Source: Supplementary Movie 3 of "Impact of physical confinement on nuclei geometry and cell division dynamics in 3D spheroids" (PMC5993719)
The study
The authors grow multicellular spheroids from HCT116 human colorectal cancer cells, either freely in suspension or embedded in agarose gel as a physical confinement, and use 3D imaging to study nuclear shape and orientation and cell division in them.

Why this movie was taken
It documents the confinement method at the scale of the whole spheroid. One HCT116 spheroid is filmed live after embedding in 1% low-melting point agarose. It is a single-panel transmitted-light (greyscale) time-lapse with no fluorescent marker; the large dark object at the first frame is the spheroid and the surroundings are the agarose gel. The clock printed at upper left runs from 0 hr to 60 hr over 61 frames, so about 1 h per frame. A scale bar is drawn at lower right, but its length is not stated in the available text. No suspension-grown control is shown in this movie.

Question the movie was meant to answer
How do the size and outline of a spheroid behave over time when it is embedded in agarose?

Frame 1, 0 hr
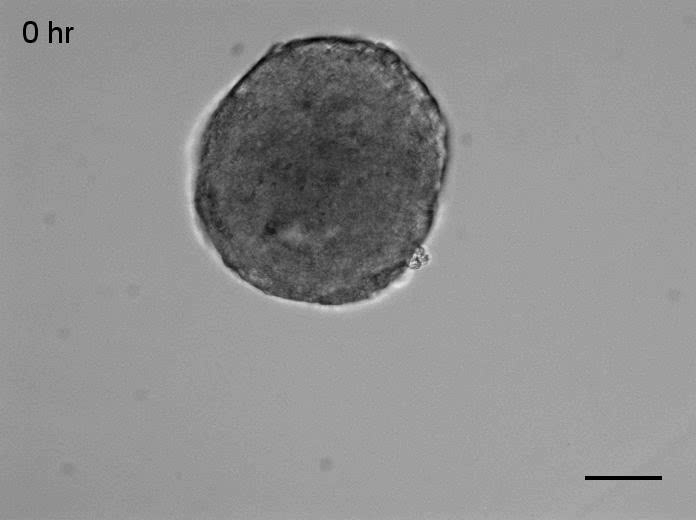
The HCT116 spheroid is a compact ball of colorectal cancer cells, bound to one another mainly by E-cadherin junctions and pulled smooth by actomyosin tension at its surface. In spheroids generally, oxygen and nutrients diffuse inward, so outer cells divide most while deeper cells tend to slow or become quiescent. Agarose lets small molecules through, but these cells neither adhere to it specifically nor digest it. To enlarge, the spheroid must therefore deform the elastic gel, which pushes back. In other confined spheroids, such compressive stress restrains proliferation. The movie tests whether this one still expands, and whether it does so evenly or by bulging or breaking out where the gel yields.

At the start the cell mass is cohesive and nearly round, about 3.3 to 3.5 scale bars across, with slightly flattened stretches of margin. The many stacked cells scatter and absorb enough light to make it dark, so neither a necrotic core nor individual divisions can be judged. Its sharp border shows no cells invading the gel. A small granular cluster clings to one flank, probably shed or dying cells that were trapped at embedding. Growth and confinement stress cannot yet be read from this single time point.

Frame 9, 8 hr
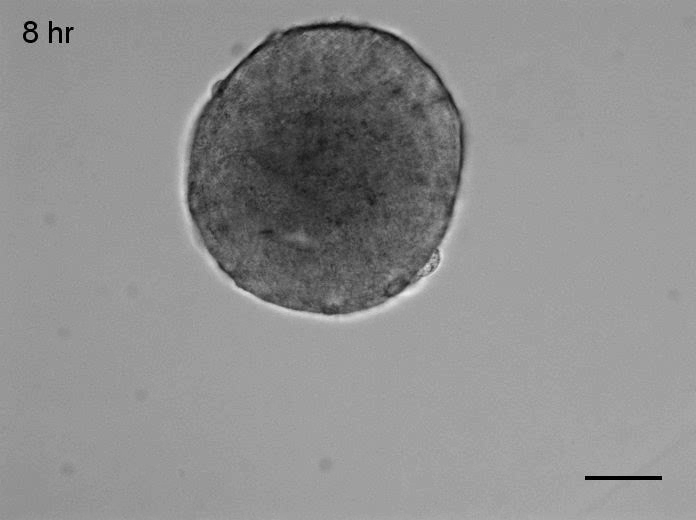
The spheroid is enlarging inside the gel, so early confinement slows it at most and does not stop it. Both its long and short diameters increase steadily by about 8 to 9%. If depth grew equally, volume rose by roughly a quarter to 30%, a rate corresponding to doubling in about a day. That is close to the division time known for unconfined HCT116 cells, so proliferation is the probable main source, although cell swelling or settling of the mass could contribute and single divisions cannot be resolved.

The cells push out on all sides with no breakout. The uneven flank opposite the flattened shoulder fills out and smooths, probably as growing surface cells press against the agarose. The granular cluster, which first stuck out, spreads into a low cap along the margin by about 3 hr, consistent with squeezing between spheroid and gel. A small rounded bump, perhaps a single cell or bleb, also appears on the opposite flank by 3 hr and persists.

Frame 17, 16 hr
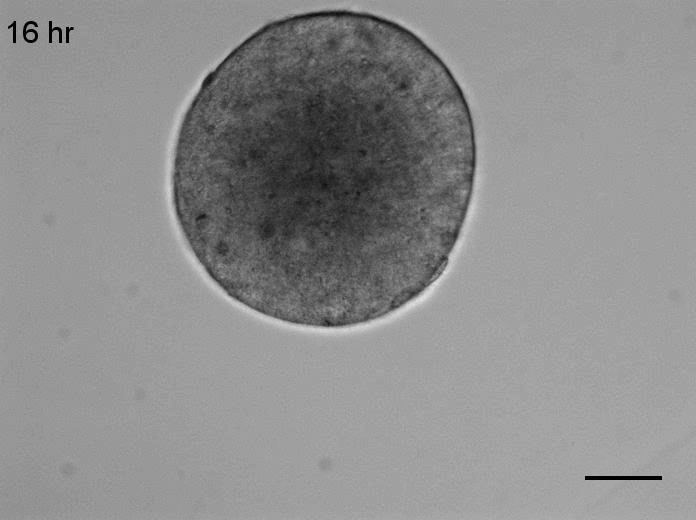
The spheroid keeps growing with no clear slowdown. Both diameters rise by another 8 to 9%, about the same fraction as in the first 8 hours, so volume again gains roughly a quarter if depth kept pace. Its centre stays put while the margin advances on every side, so the cells displace the gel almost symmetrically. Proliferation remains the likeliest source, and any stress stored in the agarose is not yet enough to slow expansion visibly.

The growing mass is overtaking its surface irregularities. The granular cap thins to a sliver by about 12 hr and is nearly flush by 16 hr, while the bump on the opposite flank flattens to a dark patch, probably as both are pressed against the gel. A pale slit within the mass fades by 15 to 16 hr, perhaps a gap or crease closing, though a focus shift could hide it. Small dark bodies become distinct in the outer zone from about 12 hr, possibly dying, condensed cells, but unproven without a death marker.

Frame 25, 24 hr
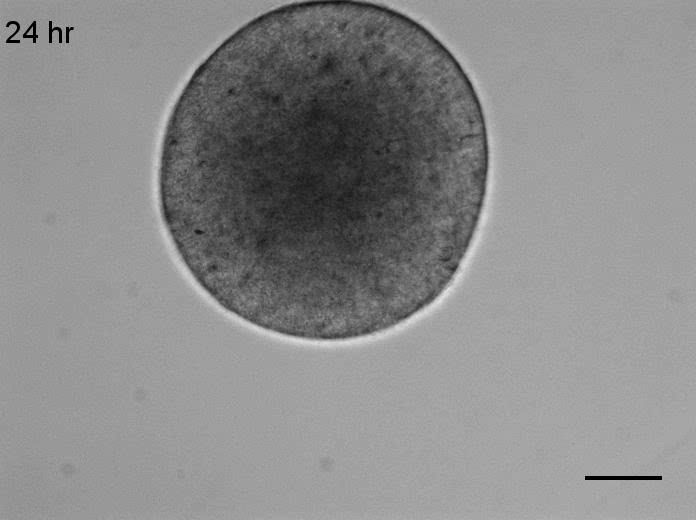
The spheroid still grows without a detectable brake. Both diameters rise by another 7 to 9%, so if depth kept pace, volume has roughly doubled since embedding. The margin has moved outward at an almost constant speed, about 0.02 scale bar per hour, throughout the first day. Steady radial advance is what division limited to an outer shell would give, while division throughout the mass should make it accelerate slightly; over one doubling the two cannot be told apart, so where cells divide stays open. The core looks darker over a wider area, consistent with more stacked cells and no proof of necrosis.

Surface cells keep advancing evenly about a fixed centre, and the gel shows no visible crack or breakout. The former bump and granular cap lose their relief by about 23 to 24 hr, leaving a smoother, slightly rounder outline, probably through tissue tension and gel pressure.

One dark body in the outer zone persists and becomes more compact, perhaps a condensed dying cell. The margin moves away from it, as expected if cells are added outside it, although its depth is unknown.

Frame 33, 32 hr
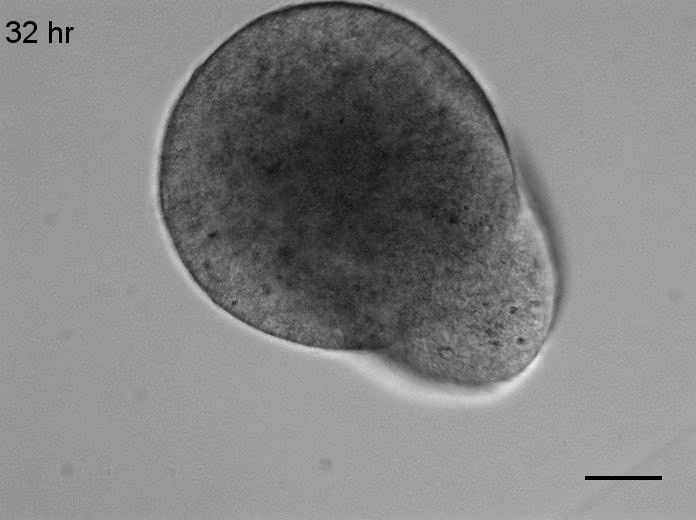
The spheroid abruptly stops expanding evenly and breaks out on one flank, probably because the gel fractured there. Within the first hour the cells bulge outward by about half a scale bar, roughly 25 times the margin's earlier pace. Yet if tissue is as deep as it is wide, total volume rises only about 2% in that hour, no more than before, and the main mass does not shrink. The burst therefore mainly redirects growth to the weak spot, with little visible recoil. The lobe then advances more slowly, about 0.14 scale bar per hour, reaching roughly 1.5 scale bars beyond the old margin by 32 hr. DLD-1 colorectal spheroids in 1 to 2% agarose also protrude within about an hour after even growth (PMC9266885), and agarose can crack around growing spheroids (PMC2645686).

The lobe opens where the granular cluster had been pressed into the margin, perhaps at a flaw, and faces a faint straight line in the gel, present since the start, that may be the gel's edge. Sharp notches flank it where intact gel probably still grips the tissue.

Dark bodies inside the main mass shift toward the lobe while the opposite margin nearly stalls, so tissue is drawn from deep within, like a viscous fluid. The lobe stays cohesive and smooth-edged, arguing against single-cell invasion. It is paler, probably thinner, and contains several dark bodies, possibly dying cells.

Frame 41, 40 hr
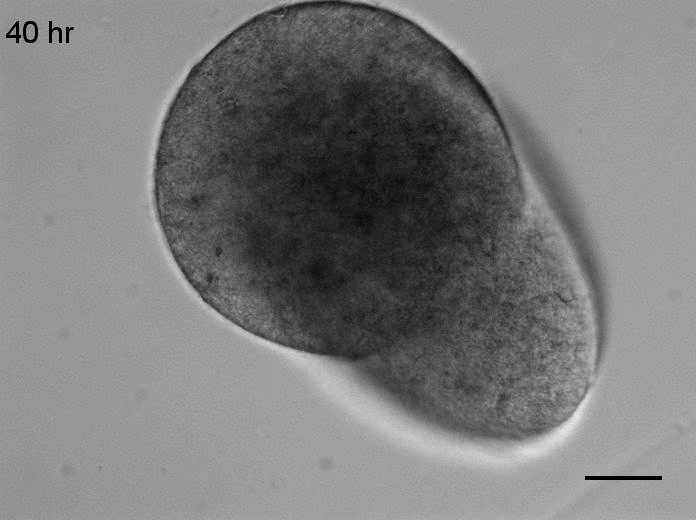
The spheroid now puts most of its expansion into the breakout lobe. The tip advances another 0.8 to 0.9 scale bar: it slows until about 35 hr, then speeds up to about 0.13 scale bar per hour. The main mass widens only 1 to 2%, far less than the earlier 8 to 9% per interval. If depth follows width, total volume still gains about a quarter in these 8 hours, close to the first day's rate. A purely elastic release should fade, so this advance is probably fed by proliferation throughout, with tissue from the main mass still flowing toward the weak side. How much comes from division within the lobe cannot be read without tracking cells.

The lobe broadens and darkens, so it is probably thickening with added cells. One notch stays nearly fixed, but the other retreats along the main mass by several tenths of a scale bar, so the opening widens as if the crack were peeling gel off the surface. Shaded bands beside the lobe extend back along the main mass, suggesting that the lobe or the crack also spreads out of focus. The margin remains smooth and cohesive, with no single cells invading. Some of the lobe's dark bodies blur after 33 hr, but at least two ride forward with the tissue until about 39 hr; their identity as dying cells remains unproven.

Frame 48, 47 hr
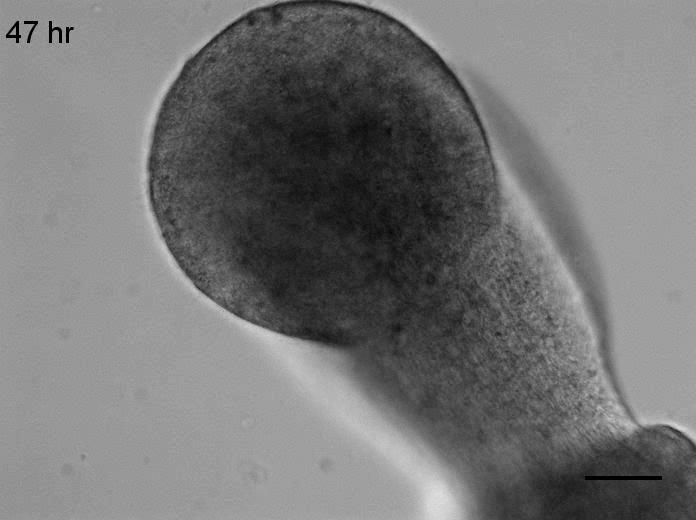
The spheroid breaks out a second time and empties part of itself into the new opening. The lobe tip speeds up to about 0.16 scale bar per hour by 42 hr and reaches the faint straight line ahead of it at about 43 hr. By 44 hr tissue has shot past the field edge, much too fast for division. It swells beyond a sharp shoulder into a dark, probably thicker head, and the shoulder lies within about 0.3 scale bar of that line. The line, unchanged in direction since the start, was therefore probably the gel's edge or a weak plane, and the head may now meet little resistance.

The main mass shrinks by about 4 to 5% across, roughly 12% in volume if depth followed. The sample drifts sideways at the same time; relative to particles in the nearby gel, the far margin draws inward by about 0.1 scale bar, so the cavity probably closes from all sides. Recoiling gel is probably squeezing cells out, aided by tissue tension. Streaks along the connecting stalk and a dark body drifting toward it fit viscous flow of cohesive tissue. Considerable stress was therefore still stored, alongside the growth that fed the lobe. Shrinkage slows but continues after 44 hr; proliferation may still add cells, but growth at the front is now out of view.

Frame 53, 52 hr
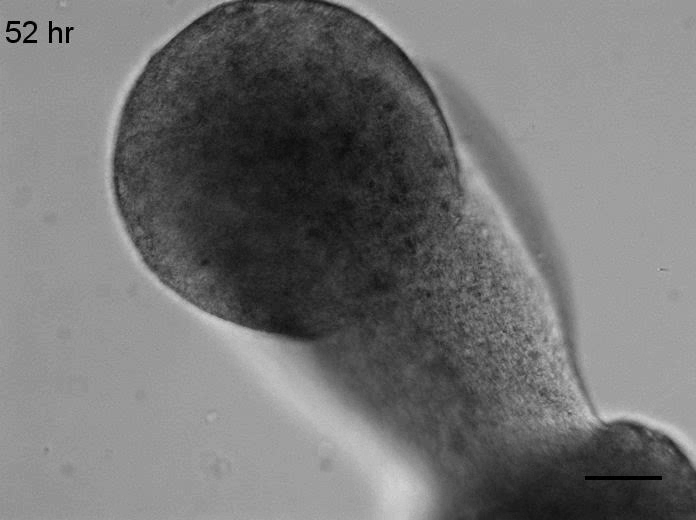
The breakout has settled into slow flow: the main mass nearly stops shrinking while its cells apparently keep draining into the stalk. It narrows by only about 1% more. The tissue's sideways drift and larger jump near the end are shared by particles in the gel, so the whole sample moved and the cells did not migrate; relative to those particles the far margin shifts inward by less than 0.1 scale bar.

A dark body at the neck at 47 hr appears to travel down the stalk toward the outer head, covering over one scale bar by 51 hr, while material near the far margin hardly shifts within the gel. Tissue therefore probably streams fastest through the neck, still as a cohesive, fluid-like mass. If outflow continues with so little shrinkage, cell division is probably replacing most of what leaves, although unseen changes in depth could also explain it.

The stalk's width and the sharp notch beside the head barely change, suggesting that most stored elastic stress was released by 47 hr and that gel still constrains the channel. The head's front remains out of view, so total growth cannot be judged.

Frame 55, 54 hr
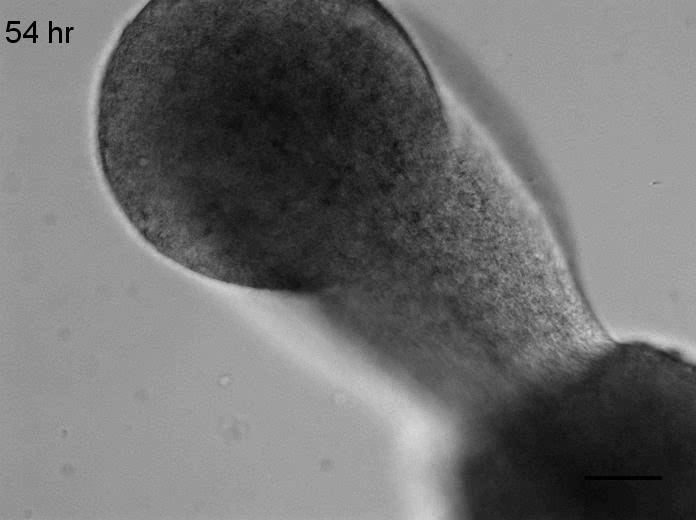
The tissue and its gel now turn together, while the main mass and stalk hardly change size. Main mass, stalk and head shoulder all swing by about 6 to 7 degrees over two hours, and gel particles on both sides turn by about the same angle without changing their spacing. This is therefore neither cell migration nor simple stage drift. The agarose piece has probably come loose and is being turned, perhaps by the head pushing on something out of view, though passive drift is possible.

The main mass stays within about 1 to 2% of its width and the stalk keeps its length, so any outflow is still roughly balanced by division or is very slow. The head looks darker right up to the shoulder, consistent with cells piling up beyond the neck, although tilting would also do this. A small knob on its surface, distinct from 53 hr, may be a bleb or shed cell. The head's front remains hidden.

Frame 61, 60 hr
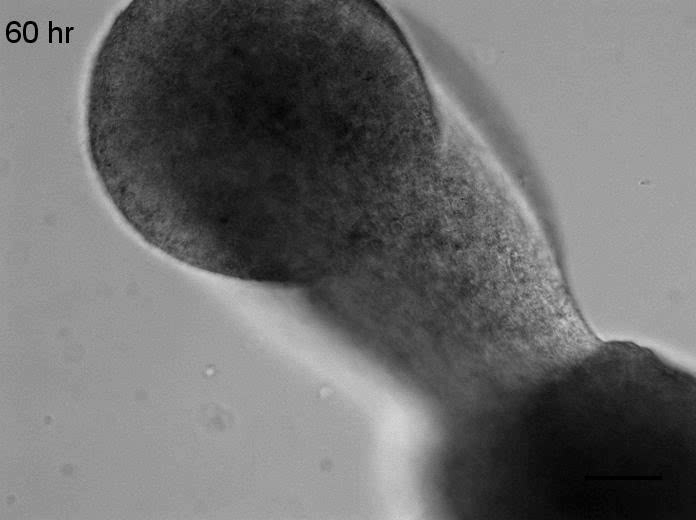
The breakout is now nearly at mechanical balance, with slow growth or filling showing mainly in the outer head. The main mass and stalk keep their size while tissue and gel particles drift together and turn back by only about 1 degree over six hours, so the fast swing has stopped. Any further outflow must be slow or matched by division, and no elastic release like that at 42 to 44 hr is seen.

The head's side opposite the sharp notch advances by less than 0.1 scale bar beyond the shared drift. That is consistent with incoming or dividing cells, but its blurred edge makes so small a shift uncertain. The knob seen at 54 hr is gone by 55 hr, so it was transient. A new rounded bulge rises beside the notch at 58 hr and broadens by 60 hr. It spans over half a scale bar and is probably a cell group pushing out where little gel resists.

Agarose therefore did not hold this spheroid's shape: even growth ended in directional escape.

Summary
HCT116 cells form a cohesive mass that grows, probably mainly by division, and must deform agarose, which they neither adhere to specifically nor digest. From 0 to 24 hr the spheroid expanded evenly about a fixed centre. Its margin advanced at a nearly constant speed, adding 8 to 9% to the diameter every 8 hours, so volume about doubled if depth kept pace, and its outline became smoother. Just after 24 hr a lobe burst from one flank, where a granular cluster had been pressed into the margin, probably through a gel fracture. Volume did not jump, so the burst mainly redirected growth. By 40 hr the lobe had lengthened while the main mass barely widened, probably through growth plus inflow of tissue. At about 43 hr the tip reached a faint straight line seen in the gel since the start, perhaps its edge. By 44 hr tissue shot past the field edge and the main mass began to shrink, losing 4 to 5% of its width by 47 hr. Slow flow through the neck probably continued to 52 hr. Tissue and gel then turned together from 52 to 54 hr. By 60 hr the main mass and stalk were nearly steady, while the outer head bulged.

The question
The movie answers the question partly. For this spheroid, agarose allowed steady, nearly round growth for a day (0 and 16 hr frames), then directional escape as a smooth lobe (40 hr), and finally a main mass, stalk and outer head (52 and 60 hr). Confinement therefore failed locally rather than holding size or shape, possibly helped by a nearby gel edge. The first day is measured clearly. Total size after about 44 hr is not, because the head leaves the field and depth is never seen. Without a suspension-grown control, the movie cannot show whether agarose slowed growth, and one spheroid cannot show whether breakout is typical, although DLD-1 colorectal spheroids also form sudden protrusions in 1 to 2% agarose (PMC9266885).

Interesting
Estimated volume rose by roughly 22 to 29% in every 8 hours up to 40 hr, before and after the first breakout. Cells may keep dividing at a similar rate whether the gel confines them evenly or has opened on one side. The first-day size trend is firm, the later volume depends on assumed depth, and the link to division is moderately sure; the study's fluorescent movie does show a cell dividing in an agarose-confined spheroid. FUCCI or EdU labelling, with beads in the gel to map strain, would test it.

The second breakout, unlike the first, shrank the main mass, and a dark body appeared to travel down the stalk. Tissue may behave as a viscous fluid squeezed out by recoiling gel and surface tension once the lobe reaches an edge or weak plane. Shrinkage is clear in projection; the flow is fairly likely. Tracking H2B-labelled nuclei in 3D, with and without myosin inhibition, would separate flow from division. Laser-cutting the gel would test stored stress, and spheroids embedded far from any gel edge would test the role of the line.

The outer head darkened and formed a new bulge from 58 to 60 hr while the main mass stayed steady. Less confined cells may proliferate more, or simply pile up there. Confidence is low, because tilt and focus also change. Comparing Ki-67 or EdU and nuclear shape across main mass, stalk and head would decide.

